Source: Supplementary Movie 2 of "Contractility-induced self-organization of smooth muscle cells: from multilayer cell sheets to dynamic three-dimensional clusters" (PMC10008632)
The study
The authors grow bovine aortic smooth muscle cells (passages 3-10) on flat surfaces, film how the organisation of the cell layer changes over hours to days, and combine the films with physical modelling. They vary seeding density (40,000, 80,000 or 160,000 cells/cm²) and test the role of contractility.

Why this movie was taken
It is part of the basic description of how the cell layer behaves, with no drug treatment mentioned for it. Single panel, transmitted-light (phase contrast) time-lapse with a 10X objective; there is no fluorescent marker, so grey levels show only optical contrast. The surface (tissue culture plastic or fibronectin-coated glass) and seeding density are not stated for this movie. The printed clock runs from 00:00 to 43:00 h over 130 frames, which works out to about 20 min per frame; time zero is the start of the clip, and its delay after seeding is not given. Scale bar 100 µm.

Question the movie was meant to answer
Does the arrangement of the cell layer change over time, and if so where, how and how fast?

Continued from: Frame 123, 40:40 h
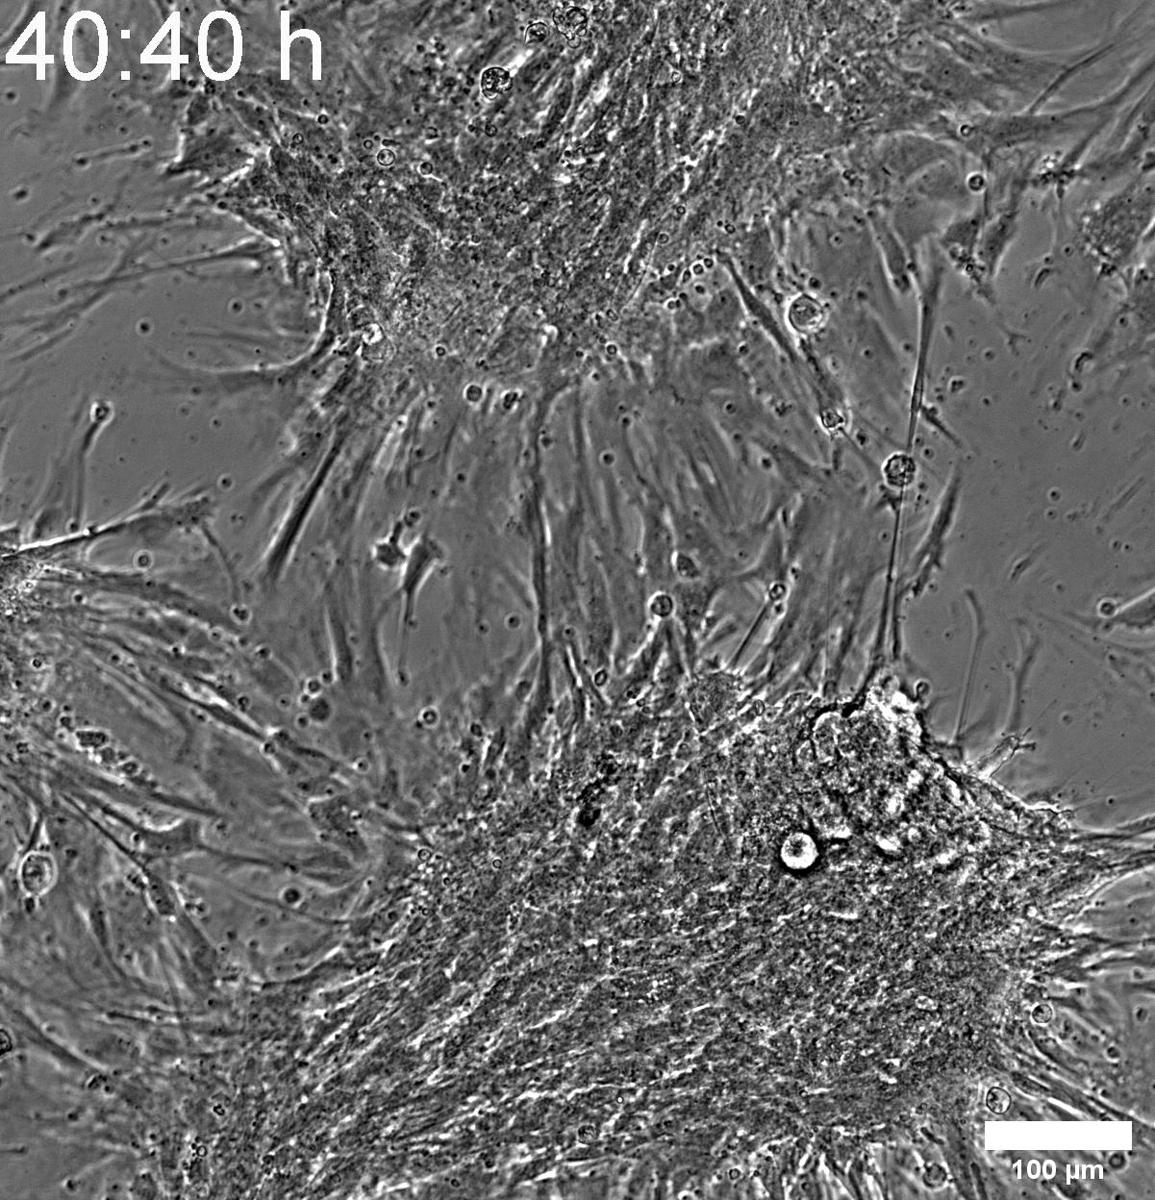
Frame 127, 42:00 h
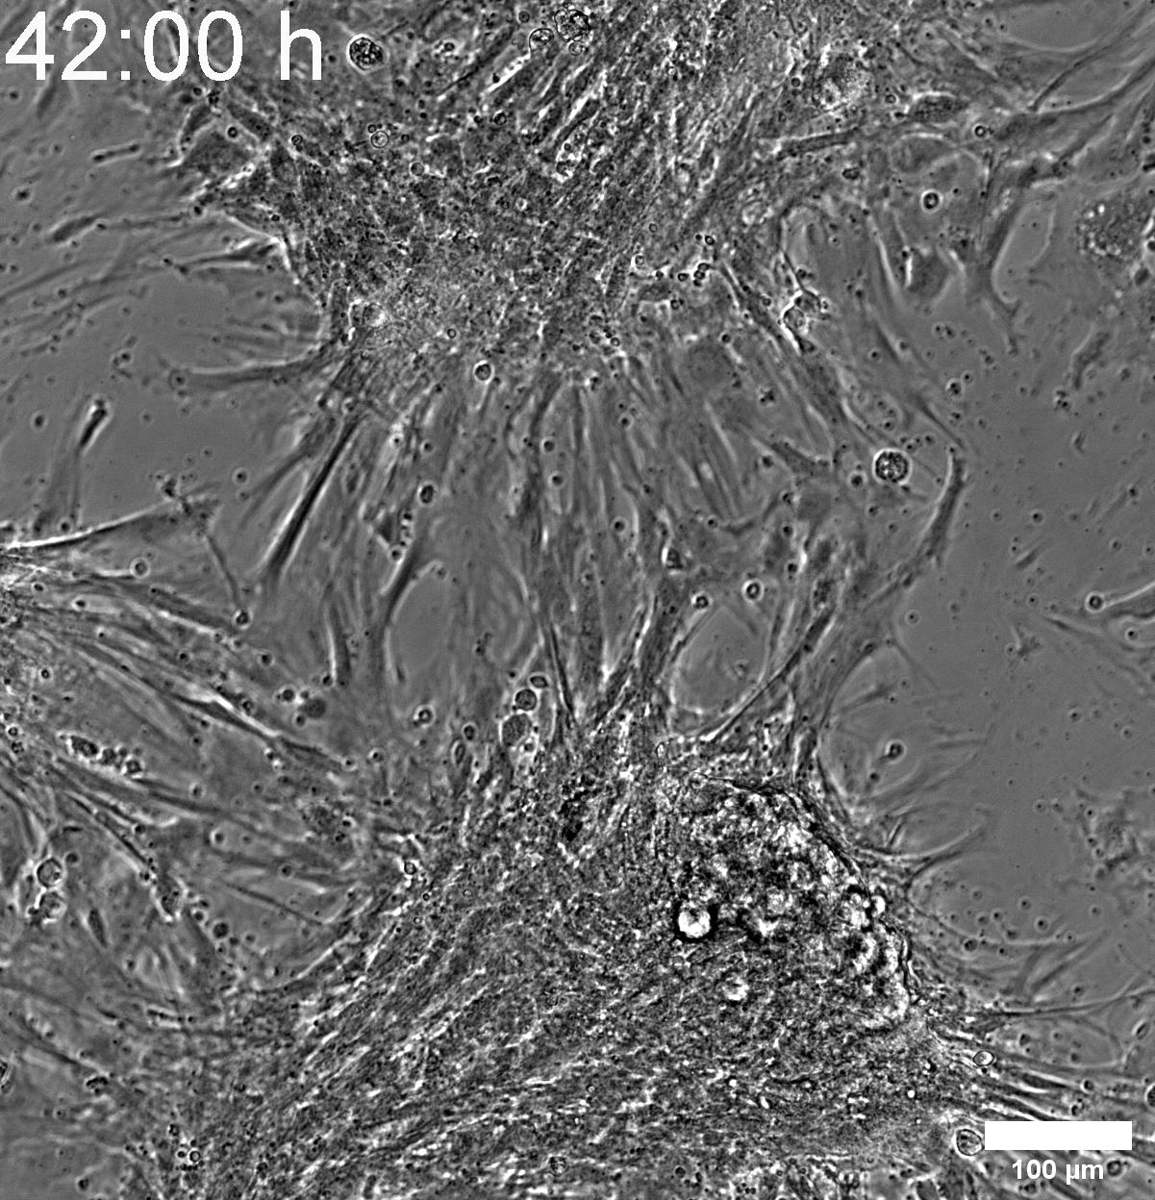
The contractile sheet is spending the tension released when its bridge broke, and it slows as elastic tissue would. The rounded body riding on it moves about 55 µm by 41:00, then about 17, 9 and 5 µm in successive 20-min steps, directed into the sheet. The outer margin drops back by about 150 µm, mostly by 41:00, and the beaded tether is gone by then. Its bead stays near where it was, so it is probably held by cells or floor beneath.

The retracting corner crumples into a growing mass of bright, rounded folds that is established by 41:00 and then nearly stable. This strengthens the case for thickening, though phase contrast gives no height. Spread cells left between the two rims are drawn into tapered arcs around clear pockets but stay attached.

In the main hole, one of the two small bodies merges with a spindle cell that already lay beside it, so it may have spread there, while the other stays compact and becomes beaded. Division still fits the pair, but whether both daughters survive is unclear. A rounded cell in the side cluster appears as a pair by 41:40, probably another division.

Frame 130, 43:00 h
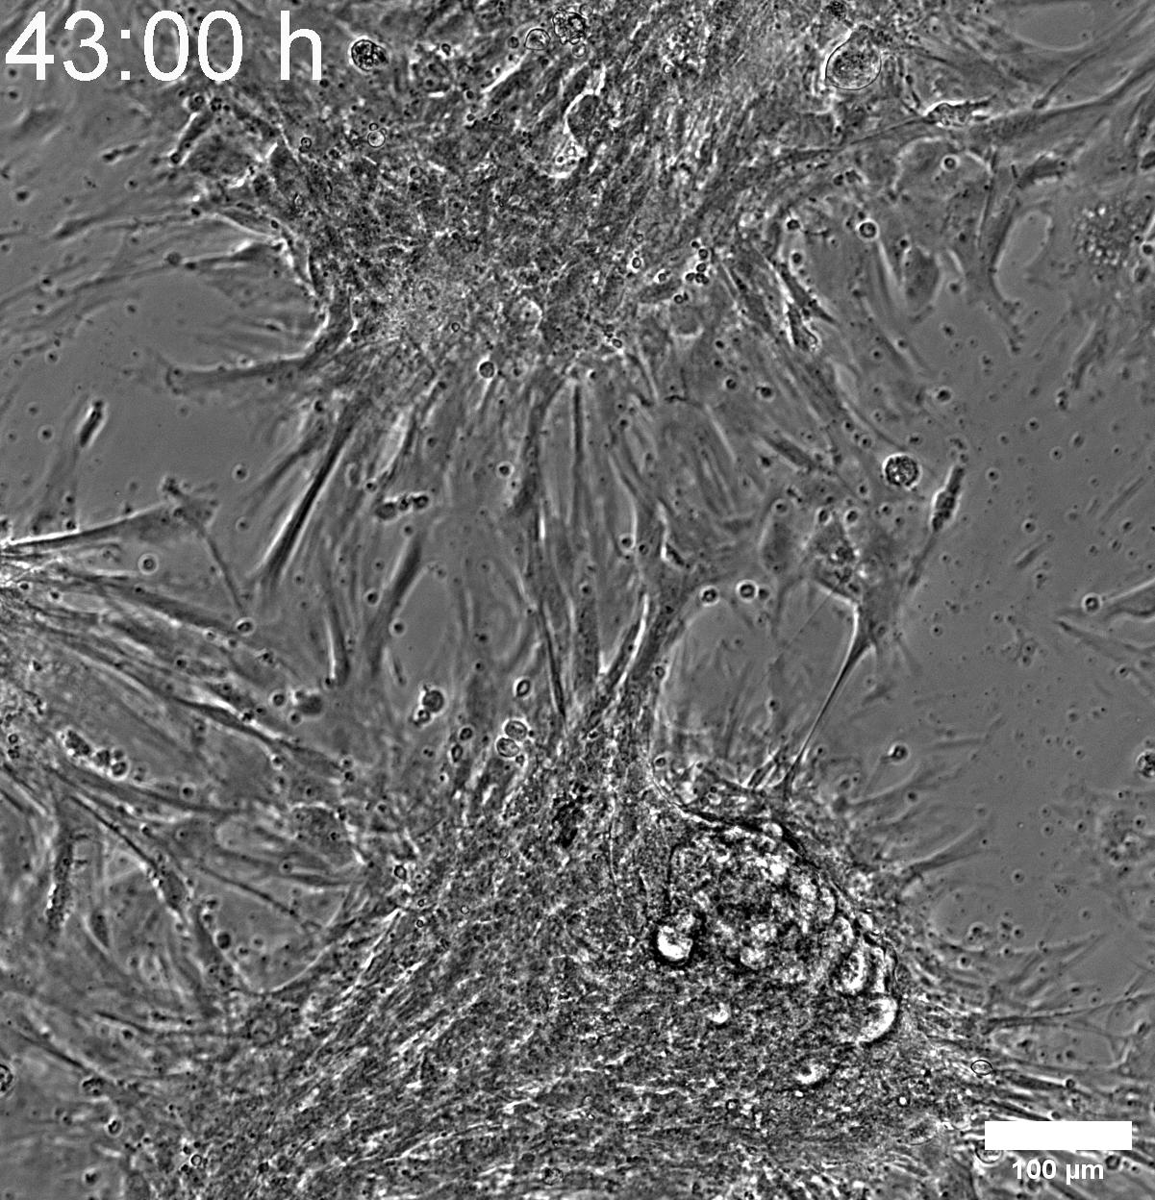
The contractile sheet has not finished relaxing: after nearly stalling, its retraction picks up again as the spread cells beside it let go. The rounded body riding on it moves only about 4-5 µm per 20 min until 42:40, then about 11-12 µm in the last step, while the folded edge facing the clearing retreats nearly 20 µm. In that same step, the outer tapered arc of cells that I described as staying attached is reduced to a thin thread, and its cell bodies contract away from the retracted tissue. A strand inside it was already lost by 42:40, so the pocket has roughly doubled in width. These cells probably still carried load, although the order of the last failure and recoil is not resolved.

The folds merge into larger, smoother lobes behind a sharply curved rim, consistent with continued compaction. A cell at the sheet's edge beside the main hole rounds up by 43:00, either entering mitosis or losing adhesion; the clip ends before this can be told. The compact body left in the main hole is now a short beaded chain and has not re-spread, so it may be dying.

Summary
The smooth muscle cell sheet behaves as a contractile tissue held stretched by its adhesions; where an anchorage or junction fails, it recoils. At 00:00 h the layer is nearly continuous, with a few gaps. A tear opens by 01:40 and reaches about 240 µm by 02:20. It then spreads in steps: cells at the rim are drawn into parallel strands, the strands are lost, and an arc of aligned cells behind them takes over, probably with their load. Strands go at 04:40, 06:40, 08:40, 12:20, 15:00 and 21:40, separated by slow periods, while a second opening enlarges at the opposite margin. Late failures are larger: the band above the hole retracts at 34:00-34:40, its limb ruptures at 38:40-39:00, and the bridge between the openings parts by 40:40. The released tissue crumples into a folded mass by 41:00. Spread cells remain on exposed surface and several cells probably divide, but neither restores the sheet.

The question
Yes, the arrangement changes, and this movie answers that clearly for this field. A nearly continuous layer (00:00) becomes dense masses joined by sparse cells (43:00). Change begins near the centre, then reaches the side gap (06:40, 08:20), opposite margin (12:00-14:00) and outer edges (24:20, 27:00, 34:40). Featureless, apparently bare surface rises from about 3% to 8% of the field by 06:00, stays near 8% until 38:40, then reaches about 20%, so loss of cover comes in an early and a late burst. Rim tissue moves at about 2-20 µm/h between failures, and an edge at about 90 µm/h in the first tear. At 39:00 a gap of about 200 µm opens within 20 min, and at 40:40 the bridge's end retreats at over 450 µm/h; 20-min sampling makes these minimum estimates. The cause is only partly answered: recoil fits contractile tension, but force, adhesion and height were not measured. One field cannot show how typical this is, or how density or surface matters.

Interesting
Thin, spread cells stay on the surface when the thick tissue leaves (02:40, 35:00, 43:00). The sheet may therefore separate between layers, or leave its best-anchored cells behind. In RAS-transformed epithelial monolayers, two distinct layers form before the sheet compacts into a 3D aggregate (PMC8514103). I am fairly confident that cells remain here, less so about layering, since some may have arrived later. Confocal imaging of sparsely labelled cells with paxillin and fibronectin staining would test this.

Gaps open behind the rim and isolate strands before they fail (07:20-12:20, 20:20-21:40, 29:20). Strand formation may show where the next failure comes, through load transfer, but not when: the first such arc lasted five hours. The sequence is clear, but the load is inferred. Laser-cutting single strands during traction force microscopy would test it.

The released corner forms bright lobes by 40:40-41:00, then smoother ones by 43:00. Folding by buckling, followed by compaction, is likely; blebbing or detachment is possible. Three-dimensional imaging with a membrane label, with and without blebbistatin, and a viability dye would distinguish them.

